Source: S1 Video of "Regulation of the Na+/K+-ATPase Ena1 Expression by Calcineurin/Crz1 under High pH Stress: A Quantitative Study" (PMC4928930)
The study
The authors shift Saccharomyces cerevisiae from acidic to alkaline medium (about pH 8.0) and measure steps in the expression of the sodium pump gene ENA1, including the behaviour of Crz1, a transcription factor controlled by the calcium-activated phosphatase calcineurin.

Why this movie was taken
It follows the same living cells while the medium is repeatedly exchanged between pH 5.8 and pH 8.0. Cells are held in place in a microfluidic flow chamber and imaged by widefield fluorescence (40x oil objective), one image every 10 s. The single greyscale channel is GFP fused to Crz1, so brightness reports where Crz1 is and how concentrated it is. According to the movie methods, Crz1 carries three GFPs and is expressed from a plasmid; another methods passage names a strain with chromosomally tagged Crz1-GFP for microfluidics, so the exact strain is slightly unsure. There is no separate marker for any cell compartment. Printed text such as "pH 8.0" presumably gives the current medium. The file repeats many frames; no clock or scale bar is evident in the supplied frames.

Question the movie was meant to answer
Does the distribution of Crz1 within cells change when external pH is switched, how quickly, and does the response differ between successive switches?

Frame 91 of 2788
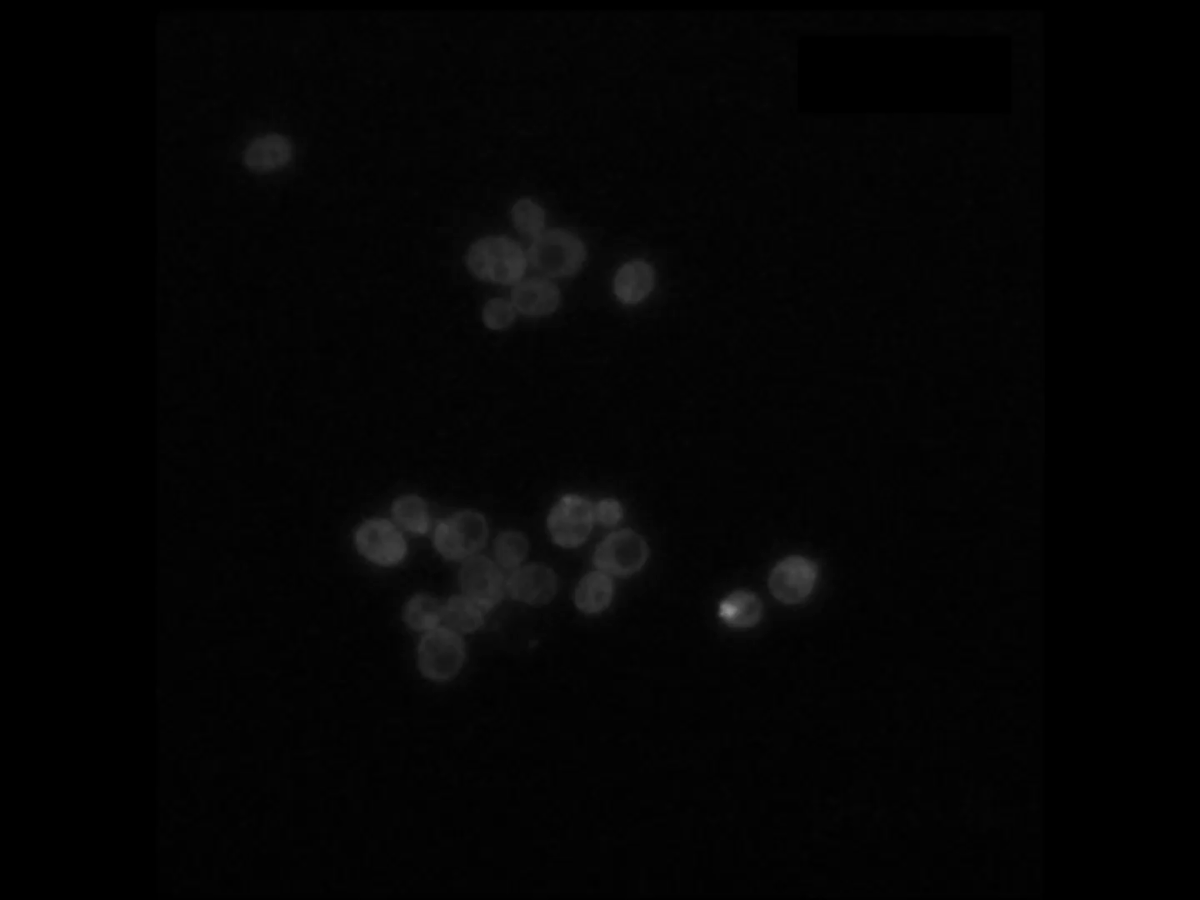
These budding yeast cells are holding Crz1 mostly in the cytoplasm, the resting state expected when calcineurin is quiet. In nearly every cell Crz1-GFP is spread diffusely, with no bright nucleus. The round dark areas inside several cells are probably vacuoles, which exclude the protein and also store most of the cell's calcium. Brightness differs modestly between cells, as expected if plasmid copy number varies, though cell thickness and focus also contribute.

From other work, phosphorylated Crz1 is kept out of the nucleus. Alkaline medium disturbs the proton gradient across the plasma membrane that drives nutrient and ion transport, and calcium enters the cytosol. Calcium-calmodulin activates calcineurin, which dephosphorylates Crz1; the importin Nmd5 then carries it into the nucleus, where it helps induce ENA1, whose pump expels sodium. Rephosphorylation and the exportin Msn5 return it to the cytoplasm. Switching between pH 5.8 and 8.0 tests how fast this cycle runs and whether it repeats equally.

One isolated cell already concentrates signal in a bright patch at one edge. This could be a spontaneous nuclear burst, known for Crz1 in unstressed yeast, or an aggregate or damaged cell; whether it disperses will help decide. No pH label is visible yet, so acidic medium is an inference.

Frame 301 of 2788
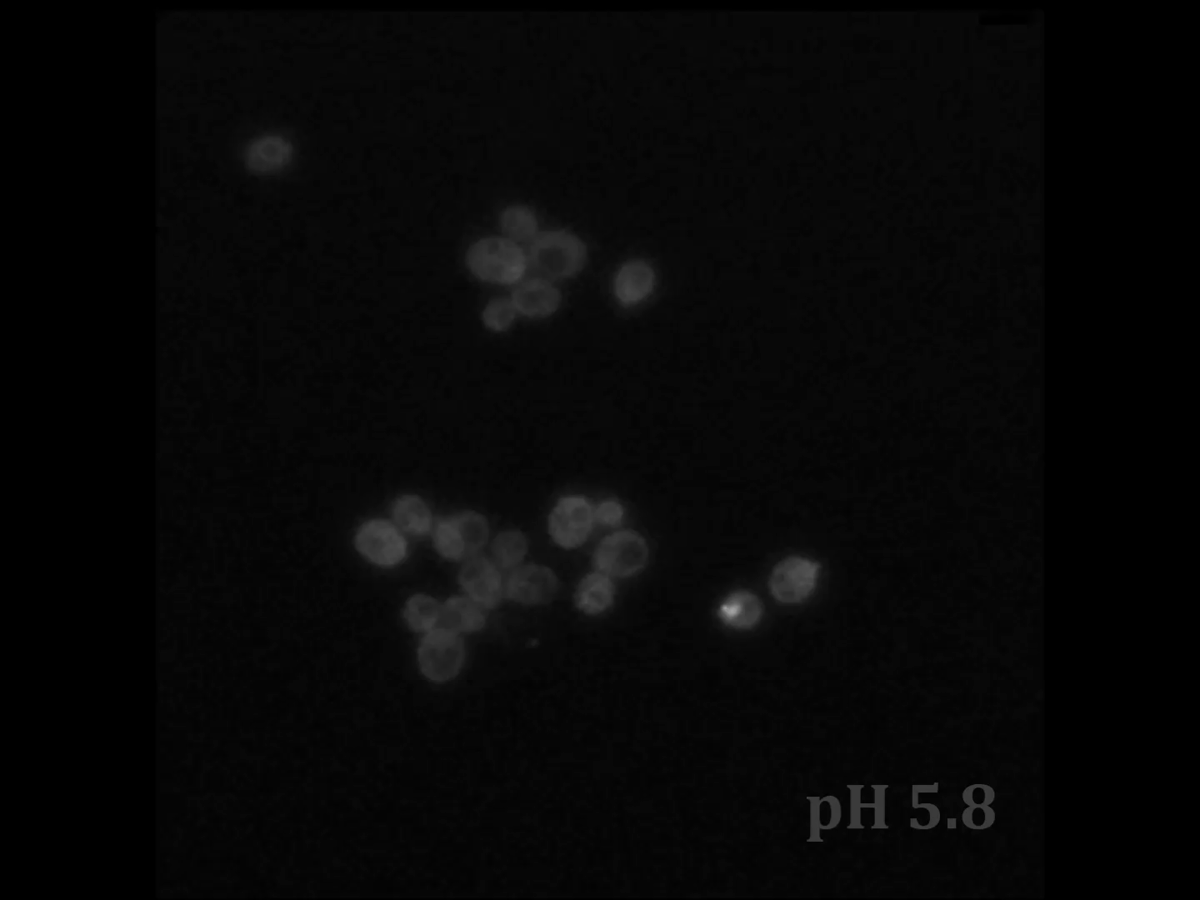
The cells keep Crz1 in its resting, cytoplasmic state, and the printed pH 5.8 now supports the earlier inference of acidic medium. No cell gains a clear new nuclear focus: Crz1-GFP stays diffuse around dark, probably vacuolar areas, with only small changes in texture that slight focus or cell movement could produce. Calcineurin is therefore probably low, with kinases and export by Msn5 keeping Crz1 out of the nucleus. This baseline suggests that flow does not quickly trigger the response. It is a weaker control for illumination: each image is held for about nine file frames, so it spans some 23 images, about 4 min if every 10 s image is shown. In other work strong blue light drove Crz1 into nuclei through calcineurin only after about 20 min (PMC3546054).

The isolated cell keeps its bright patch throughout, though the patch changes shape and lies slightly farther from the cell edge by the end. Its persistence makes a brief nuclear burst less likely and favours an aggregate, a damaged cell or sustained nuclear Crz1. Without a nuclear marker these remain unresolved.

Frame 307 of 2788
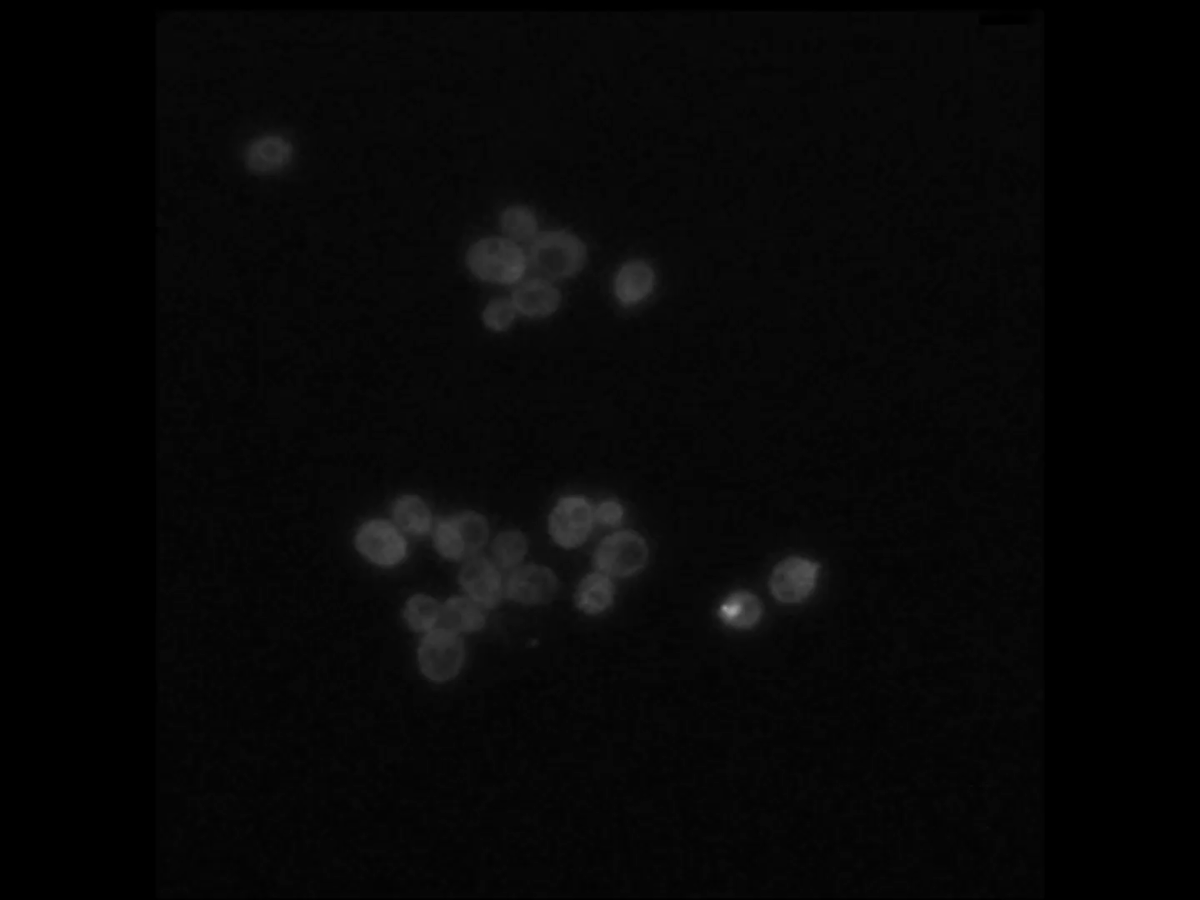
The cells have not moved Crz1: Crz1-GFP remains diffuse in the cytoplasm around the same dark, probably vacuolar areas, and no new nuclear focus appears. The isolated cell's bright patch is also unchanged, so it neither disperses nor helps decide between an aggregate, damage and sustained nuclear Crz1.

The pH 5.8 label has disappeared, but no pH 8.0 label has replaced it. The medium may be about to change, but the missing label alone does not show that alkaline medium has reached the cells. Because the file repeats images, this short interval may contain little or no new biological time. Even after a real switch, calcium entry, calcineurin activation, Crz1 dephosphorylation and nuclear import must come first, so a lack of response here says nothing about whether the cells can respond. It simply leaves a resting pattern against which to time the next change.

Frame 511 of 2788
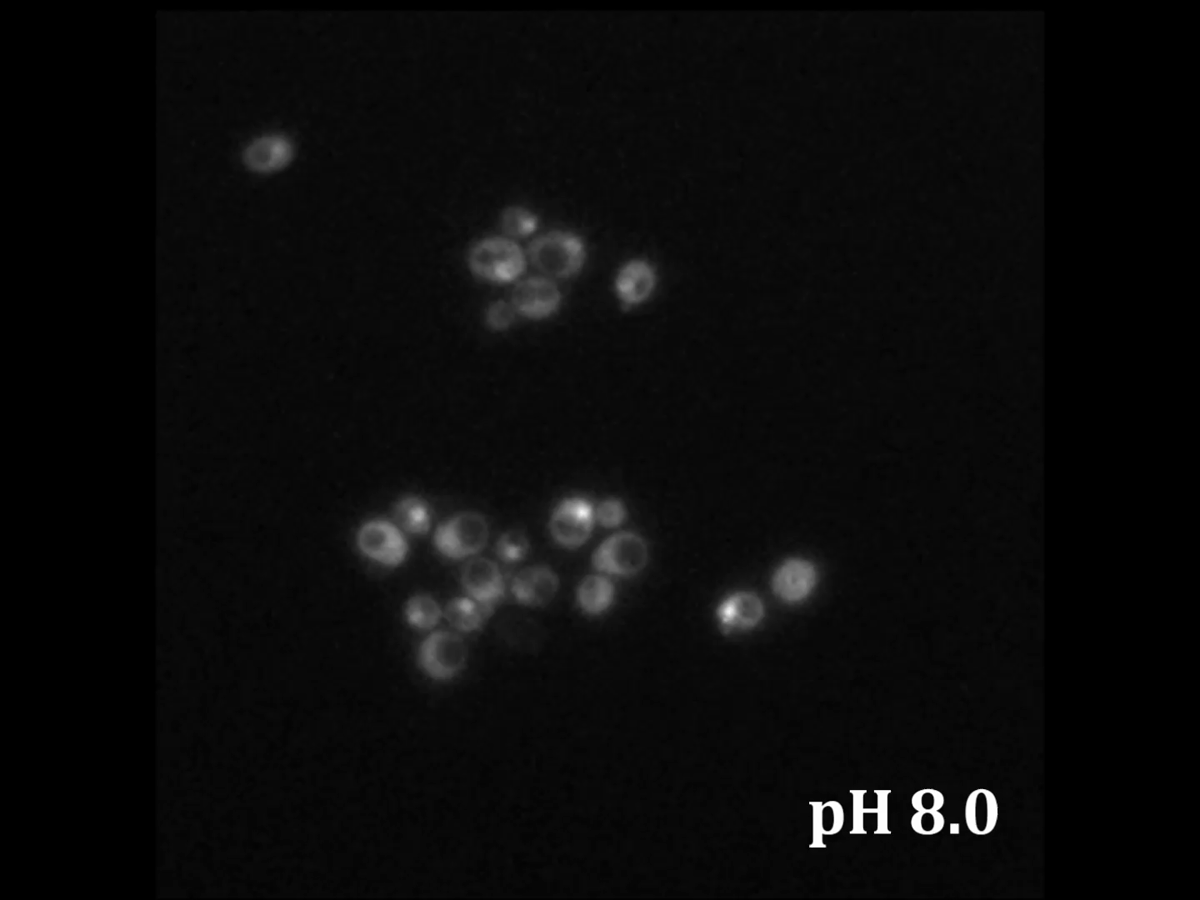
The yeast are now moving Crz1 from cytoplasm to nucleus in response to alkaline medium. Crz1-GFP is still diffuse while the label announces the rise to pH 8.0. Compact foci then emerge gradually beside the dark vacuoles, faint at first and clear in several cells of both clusters by the end. Each sits where a nucleus would be expected, although no marker confirms it. The first new foci appear about 17 images after the label, roughly 3 min if every 10 s image is shown once. That lag and build-up fit calcium entry and calcineurin activation preceding dephosphorylation and Nmd5-driven import, though when the new medium reached the cells is not shown.

The response is uneven: other cells stay largely diffuse, perhaps because calcium signals differ or their nuclei lie out of focus. The whole-cell brightening came before the foci, alongside sharper vacuole outlines, so refocusing or display scaling is likelier than new Crz1.

The isolated cell's patch weakened, then strengthened with the others' foci. This makes a fixed aggregate less certain and nuclear Crz1 more plausible, though focus could contribute.

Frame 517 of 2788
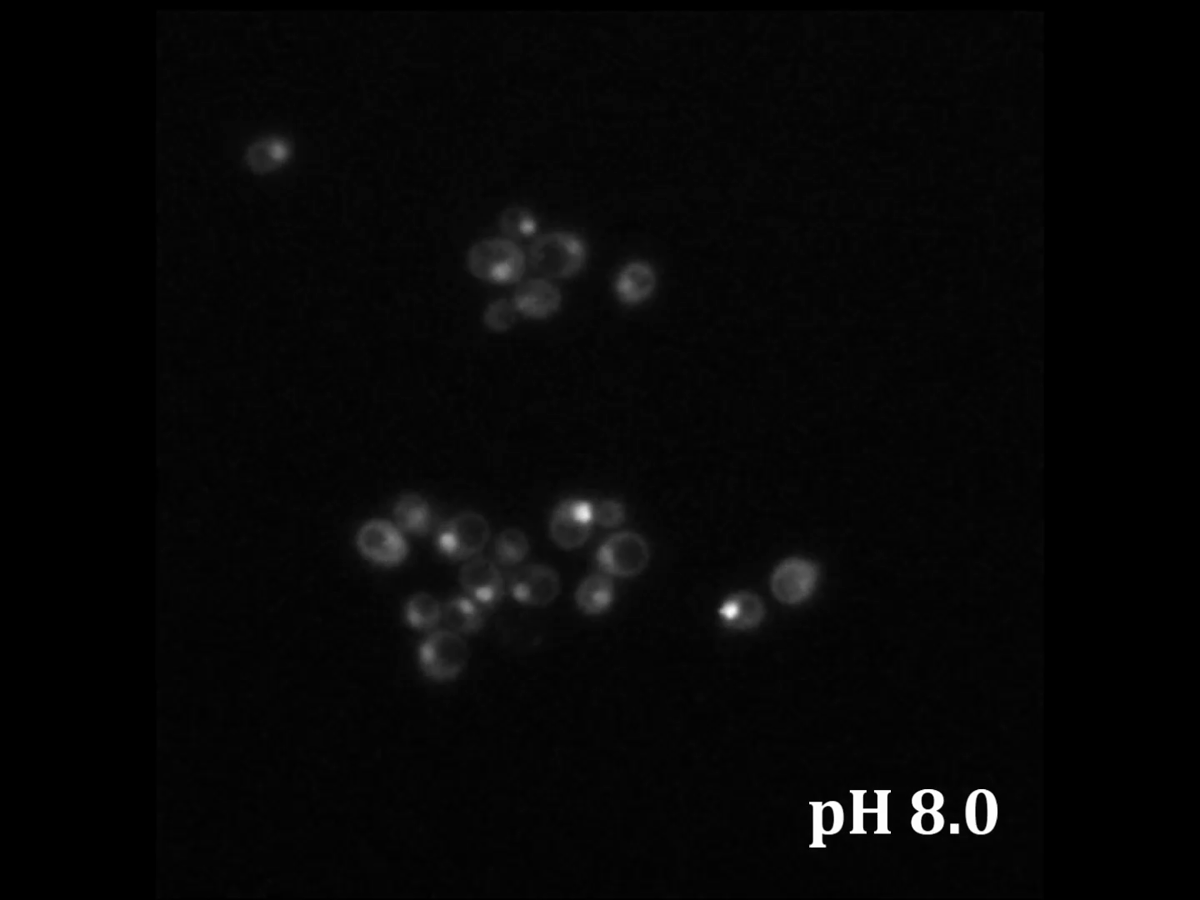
The yeast are still loading nuclei with Crz1, but most of the abrupt change here is probably a new focal plane showing nuclei that were already filling. In one image step the cells with a clear, compact Crz1-GFP focus rise from about five to 14 of 22, far faster than the build-up before it. Several cells of the lower cluster that were diffuse or only faintly uneven now show a distinct spot beside the vacuole. In the same step two small lower-cluster cells lose their sharp foci while neighbours gain them. Such opposite changes at once fit refocusing better than sudden import in some cells and export in others. The background dims as well, so the darker cytoplasm owes something to display scaling or lost haze and cannot be read as depletion alone.

The spots that appear are still informative. They sit beside vacuoles in cells of both clusters, as nuclei would, and no cell had such a spot at pH 5.8 except the early-patch cell. Calcineurin is therefore probably keeping much of the Crz1 dephosphorylated, although this step gives no import rate.

The cell with the early patch now has one of the brightest, most compact foci and dimmer cytoplasm, which fits nuclear Crz1, though focus contributes and an aggregate remains possible.

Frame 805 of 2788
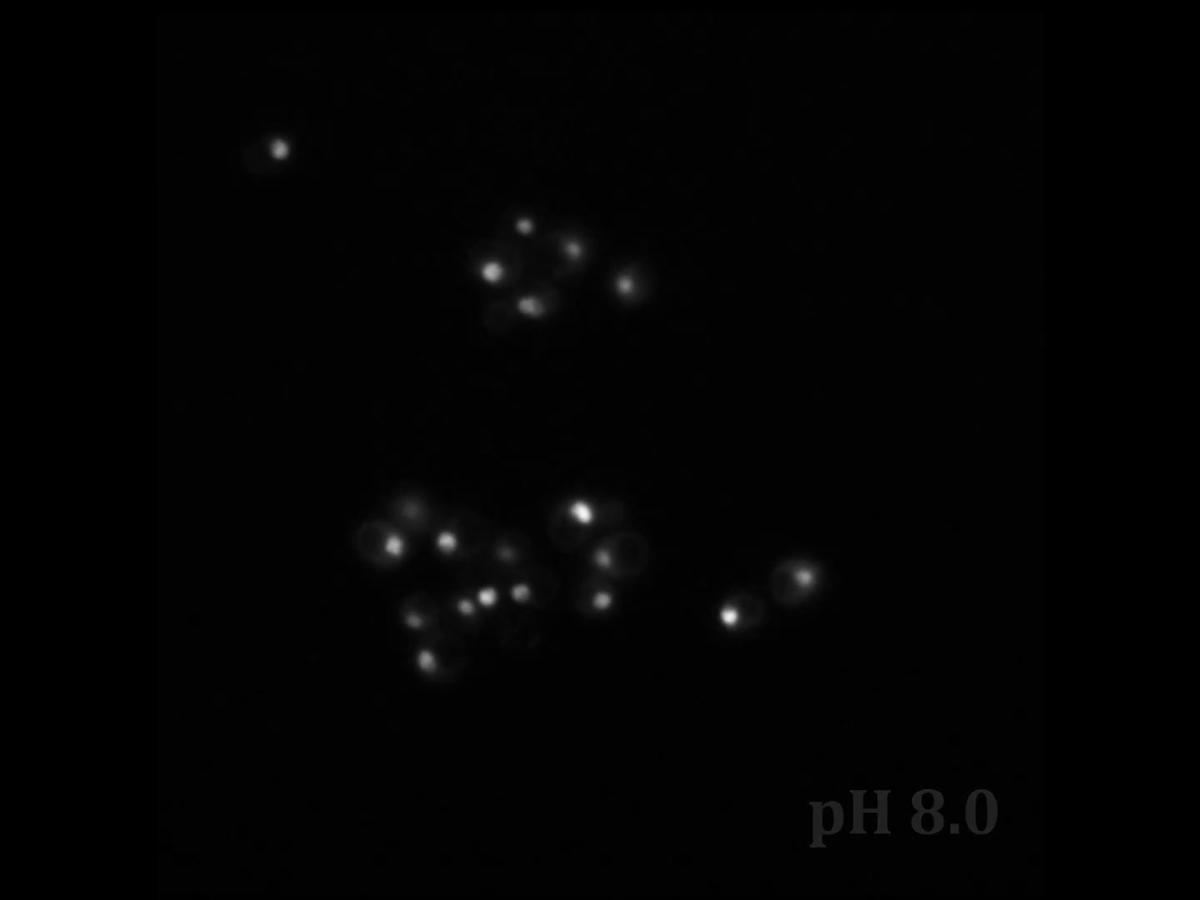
Sustained alkaline stress has driven Crz1 in nearly every cell into the nucleus and largely emptied the cytoplasm. Most cells gain a clear focus early in the interval, but the contrast between focus and cytoplasm keeps climbing through the middle of it and levels off only near the end. Nuclei therefore go on collecting Crz1 well after the foci first become visible. Bleaching alone would not deplete cytoplasm while sparing nuclei, although display scaling may exaggerate the contrast. With no later retreat, calcineurin probably still outpaces the kinases and Msn5 export.

Cells differ more in timing than in whether they respond: the neighbour of the early-patch cell stays diffuse at first, then gains a distinct focus. Small lower-cluster cells also show foci, so their earlier loss was more likely focal drift than lasting Crz1 exit. A few hazy spots are probably nuclei out of focus.

The small cell touching the brightest nucleus dims without gaining its own focus. It may be a bud whose Crz1 drains through the neck into the mother's nucleus.

The fading pH 8.0 label may precede another switch, but Crz1 shows no return yet.

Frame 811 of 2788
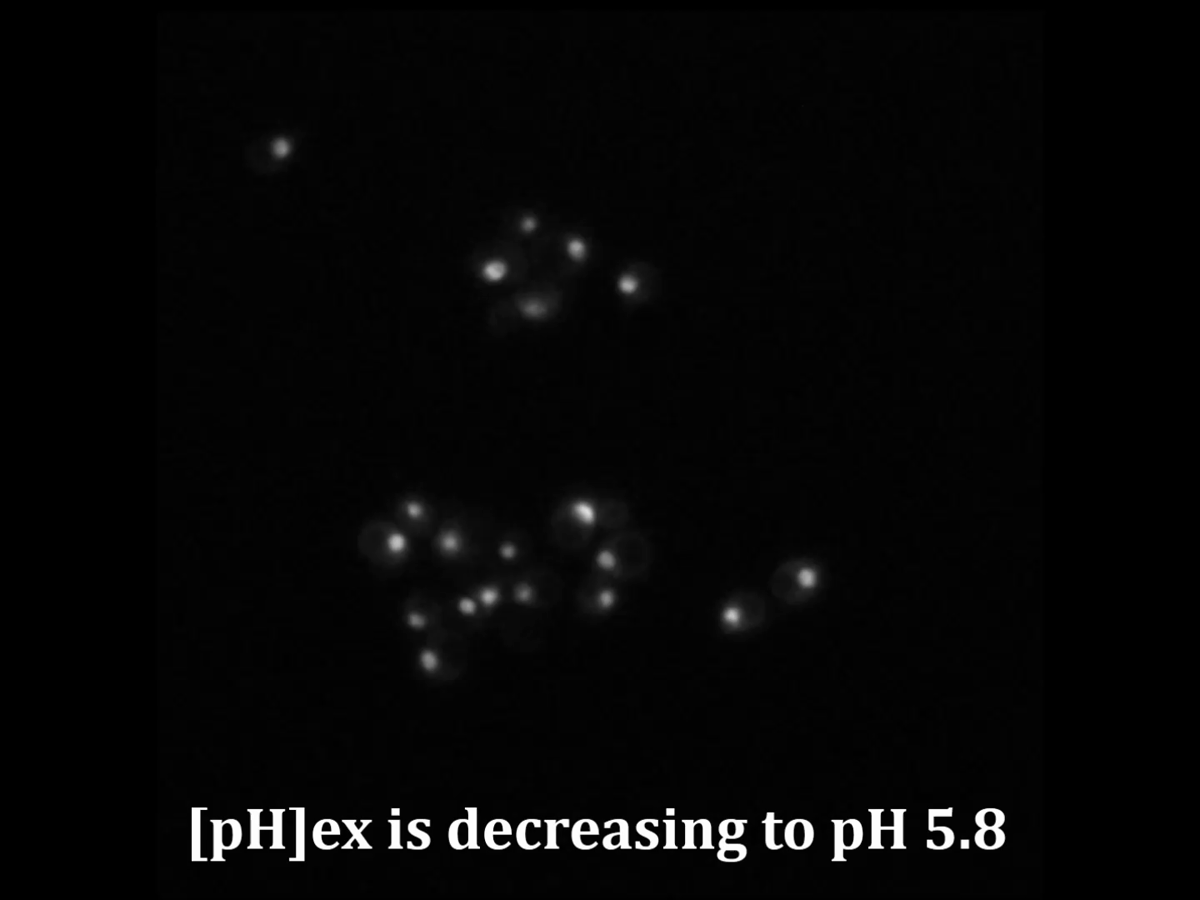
The yeast still hold Crz1 in their nuclei as the label announces the return to pH 5.8, and their cytoplasm does not visibly refill. Export needs the external pH to fall, calcium signalling and calcineurin activity to subside, and kinases to rephosphorylate Crz1 before Msn5 can carry it out, so this may simply be too early. Repeated frames prevent measuring that delay.

Individual foci change in opposite directions: two hazy ones in the lower cluster sharpen into compact spots, while a neighbour's focus and that of the lowest cell in the upper cluster soften. Together with a slight shared shift of the cells, this points to a change of focal plane or cell tilt, perhaps from the medium exchange, rather than import in some cells and export in others. The sharpening supports the earlier reading that hazy spots were nuclei out of focus. The softened foci could still be early Crz1 exit, which a lasting rise in cytoplasmic signal would show.

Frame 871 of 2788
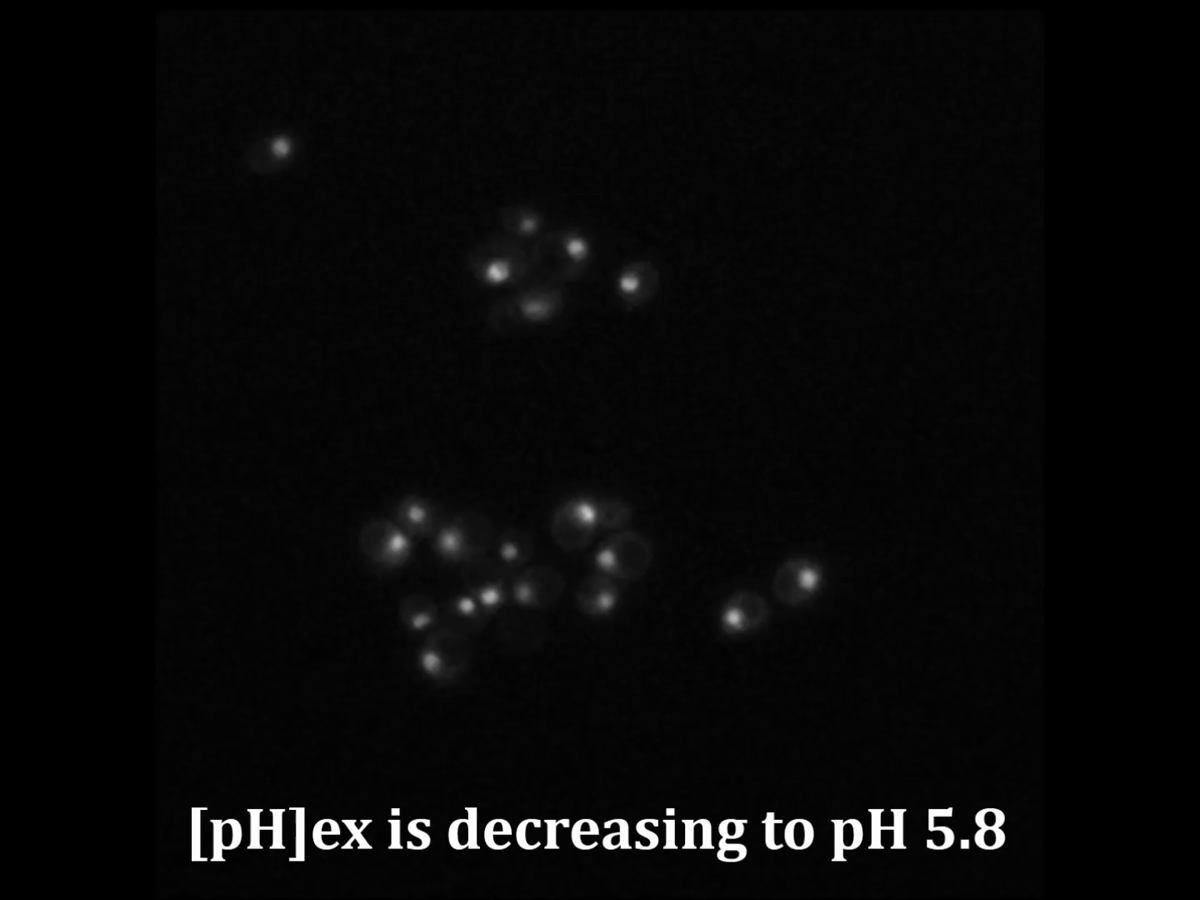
The yeast are beginning to return Crz1 to the cytoplasm, so export probably now slightly exceeds import as calcineurin activity falls. Cytoplasmic Crz1-GFP rises gradually in many cells, revealing faint rims around the dark vacuoles, while foci hold steady or dim slightly. The background also looks a little grainier, so display scaling may add to the rise, but the smaller contrast between focus and cytoplasm within single cells favours relocation. Nearly all nuclei still hold a clear focus, so Crz1 is only partly redistributed. Lingering calcium signalling, slow rephosphorylation or limited Msn5 export could each set that pace.

The brightest nucleus loses some intensity while its own cytoplasm and the small cell touching it become more visible. That fits Crz1 flowing back into a bud through the neck, although a separate cell recovering its own diffuse signal would look the same. The lower-cluster focus that flattens and shifts is more likely nuclear movement or focus than export.

